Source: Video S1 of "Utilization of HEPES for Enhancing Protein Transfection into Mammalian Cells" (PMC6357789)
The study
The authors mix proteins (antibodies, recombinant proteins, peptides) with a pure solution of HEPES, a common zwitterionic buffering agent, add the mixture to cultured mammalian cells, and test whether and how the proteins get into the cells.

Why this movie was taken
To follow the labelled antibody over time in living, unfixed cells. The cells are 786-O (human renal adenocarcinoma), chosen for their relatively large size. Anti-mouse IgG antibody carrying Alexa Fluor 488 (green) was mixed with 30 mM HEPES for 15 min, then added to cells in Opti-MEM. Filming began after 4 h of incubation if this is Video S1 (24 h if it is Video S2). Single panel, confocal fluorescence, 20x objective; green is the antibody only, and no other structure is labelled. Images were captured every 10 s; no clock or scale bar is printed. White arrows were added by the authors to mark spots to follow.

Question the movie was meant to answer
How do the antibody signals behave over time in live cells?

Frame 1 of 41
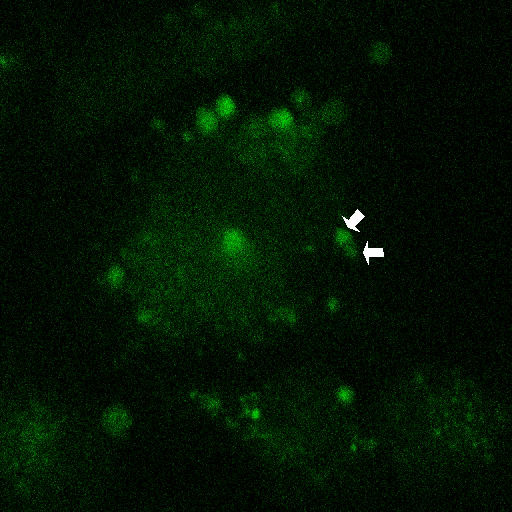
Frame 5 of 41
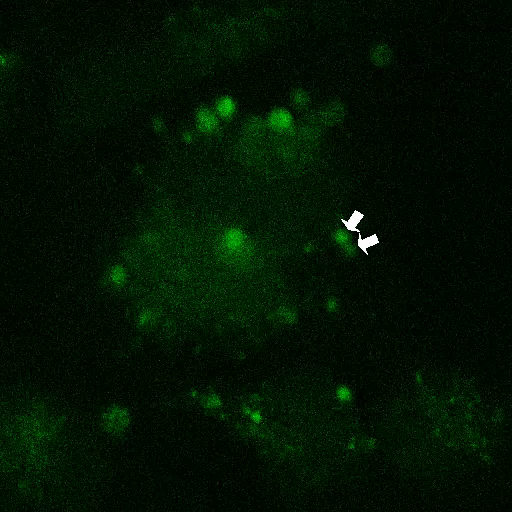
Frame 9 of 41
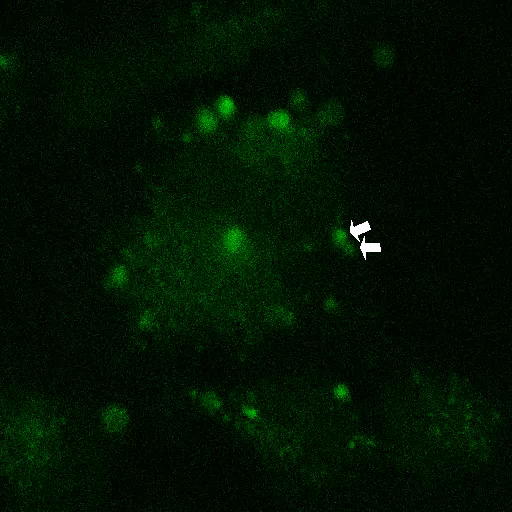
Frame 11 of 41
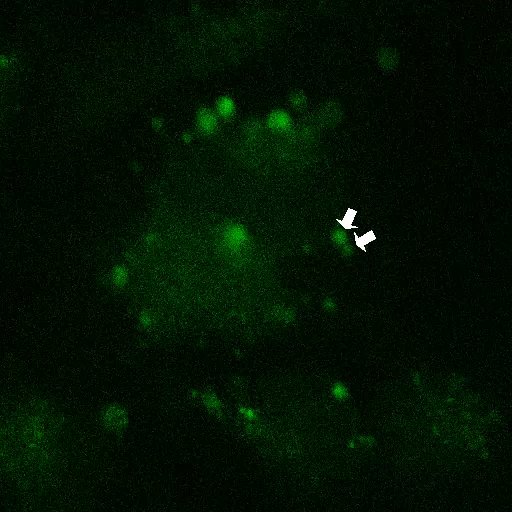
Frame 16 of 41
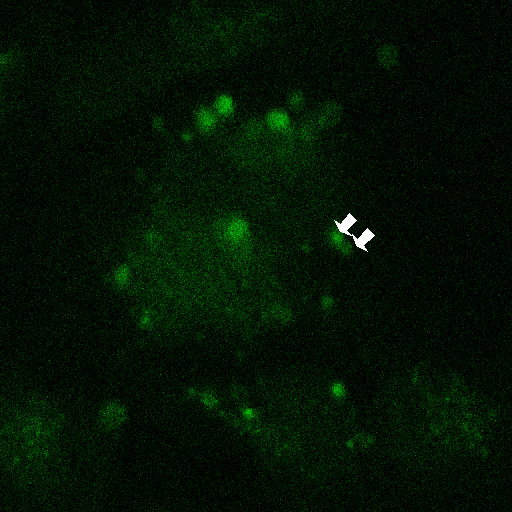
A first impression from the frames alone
Displacement of the bodies looks graded with position, like one-axis contraction of the cell, and may drive the arrowed pair's contact. Seen: comparing first and last frames by eye, bodies on the arrowed flank move inward most, those right of the top cluster less, the left pair of the top cluster hardly at all, and the opposite flank moves inward the other way. Shift seems to grow with distance from a near-stationary line, with little matching shortening along the other axis. Known: separate motor-driven vesicles need not show such a graded field, whereas a contracting cortex or retracting lamella can carry attached cargo passively. Inference: much of the apparent antibody movement may be cell contraction, and margin retraction may press, turn or overlap the arrowed bodies. The earlier notes recorded convergence but neither its graded form nor its possible link to the merging pair. Handling, light exposure or HEPES/Opti-MEM conditions could be the cause.

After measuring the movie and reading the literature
One narrowing cell carries antibody spots inward
In one live cell, most antibody spots drifted inward because the whole cell narrowed by about 8% across its width and carried them, but this narrowing does not by itself explain why the two arrowed spots came together.

Two limits come first. The clear pattern is in 1 of 6 cells examined, and neither its force nor its trigger can be tested: there is no membrane, actin or brightfield channel, no inhibitor, and no low-light or no-HEPES live movie.

Within that one cell the graded motion is real. Of 16 tracked bodies, 15 follow it in x: the left flank moves right by 5-8 px, the right flank left by 9-13 px, and bodies near x=200 hardly move. The gradient is -8.4%, R2 0.94, and survives leave-one-out, permutation and cluster tests. The exception is the large central body, which moves 14 px upward against the field.

Cytoplasm with the bodies masked also compresses, by 7.7% in x, and the outline narrows by 5-7%, so this is more than separate vesicle traffic. However, the cytoplasm also compresses by 5.7% in y. The method returned zero for no motion and recovered imposed strains with and without a y part, so 'one-axis contraction' is wrong for the cytoplasm, though the bodies themselves show no reliable y-gradient. Anisotropic narrowing is the safer term. Drift and scan distortion fail because objects at the same x move oppositely. Focus change is disfavoured by constant body widths, but not excluded.

The proposed link to the arrowed pair, one event, is not supported in its simple form. Its separation falls from 15.9 to 9.5 px while it turns from 59 to 87 degrees. Cell-wide strain predicts under 1 px of relative motion; about 8 px in x and 4 px in y are seen. Local margin folding or active movement remain possible. The final object is still twice as long as wide, so fusion is not shown either; late endosomes in another cell type round up within about 20-50 s.

Repetition is poor. The two other files overlap and show one 24 h cell with gradients of 1-2% and low fits. The four neighbours give mixed, sheared or poorly fitting fields.

The paper calls the movie '4 h Fusion' and reads the dynamics as endocytic. Fig. 5A shows the same cell without noting its narrowing; Figs 4 and 6 offer only still images of live 786-O cells. Organelles moving with deforming cytoplasm is known, as is reduced spread area after illumination. What remains is a caution about one cell: its puncta movement should be registered to the cell before being read as transport.

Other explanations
1. Stage drift or scan distortion: 0.03. L2 (x=116) moves +8 and D1 (x=117) -7 px; the isolated sphere TR moves +5 while the right flank moves about -10.

2. Focus change on a domed cell: 0.1. It could shrink the outline and dim spots (most dim about 5-25%), but discrete bodies shift sideways at nearly constant width (L2 5.01 to 5.03, B3 5.33 to 5.26 px). Without a z-stack it is not excluded.

3. Separate motor-driven transport of each body: 0.1 as the main cause. It may explain N and residuals. Against: the masked cytoplasm moves too.

4. Neighbours pulling or pushing: about 0.2, overlapping with the main explanation. All four neighbours also shift or deform, so a shared mechanical or environmental cause is possible.

5. Light-, wash- or HEPES/Opti-MEM-induced retraction: untested. A nuclear-stain image was taken before 0 s. Neighbours given the same treatment do not clearly share the field, which speaks weakly against a uniform cause.

6. True fusion of the pair: possible. The final object is elongated (moment axes 4.3 x 8.6 px; two-component fit still 9.5 px apart), so docking, rotation and overlap fit as well.

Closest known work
Nearest opened paper for the principle: PMC7759381 (opened). Organelles, microtubules, F-actin and cytosol co-move as a deforming gel in frog egg extract. Same: organelles carried with deforming cytoplasm. Differs: extract asters, not an adherent cell.

PMC4686977 (opened): fluorescence illumination of fibroblasts relaxes force at once and reduces spread area by 30 min. Same: possible imaging-related loss of area. Differs: relaxation, other light, no vesicles.

PMC13015778 (opened): model of organelles co-migrating with moving microtubules. Related principle, review.

PMC11498936 (opened): late endosomes fuse to one round vesicle in about 20-50 s. Contrast with the elongated pair here; different cells and much larger vesicles.

PMC8718804 (abstract only): blue light affects PC3 motility.

Left as new: only the measurement that one HEPES-transfected cell's puncta displacement is mostly shared cell deformation in x. Ten searches found no paper making that correction for these movies.

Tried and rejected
Rigid drift and x-only scan distortion: rejected. One global linear field: R2 falls to 0.49 in x and 0.41 in y; the central-cell field fails for D1, S2, TR and TL but happens to match S1, S3 and S4. Defocus: disfavoured, not excluded. Linear strain as the cause of the pair's approach: rejected. 'One-axis' strain of the cytoplasm: rejected by controlled texture tracking. Contraction of neighbours, x-gradient unmasked: bottom-middle -4.2% (R2 0.28; +1.2% when masked), bottom-right -4.2% (R2 0.55), bottom-left -6.2% (R2 0.20), top +2.0% (R2 0.06); mixed, with shear, so not counted. The bottom-right outline narrows about 8%, the bottom-middle does not.

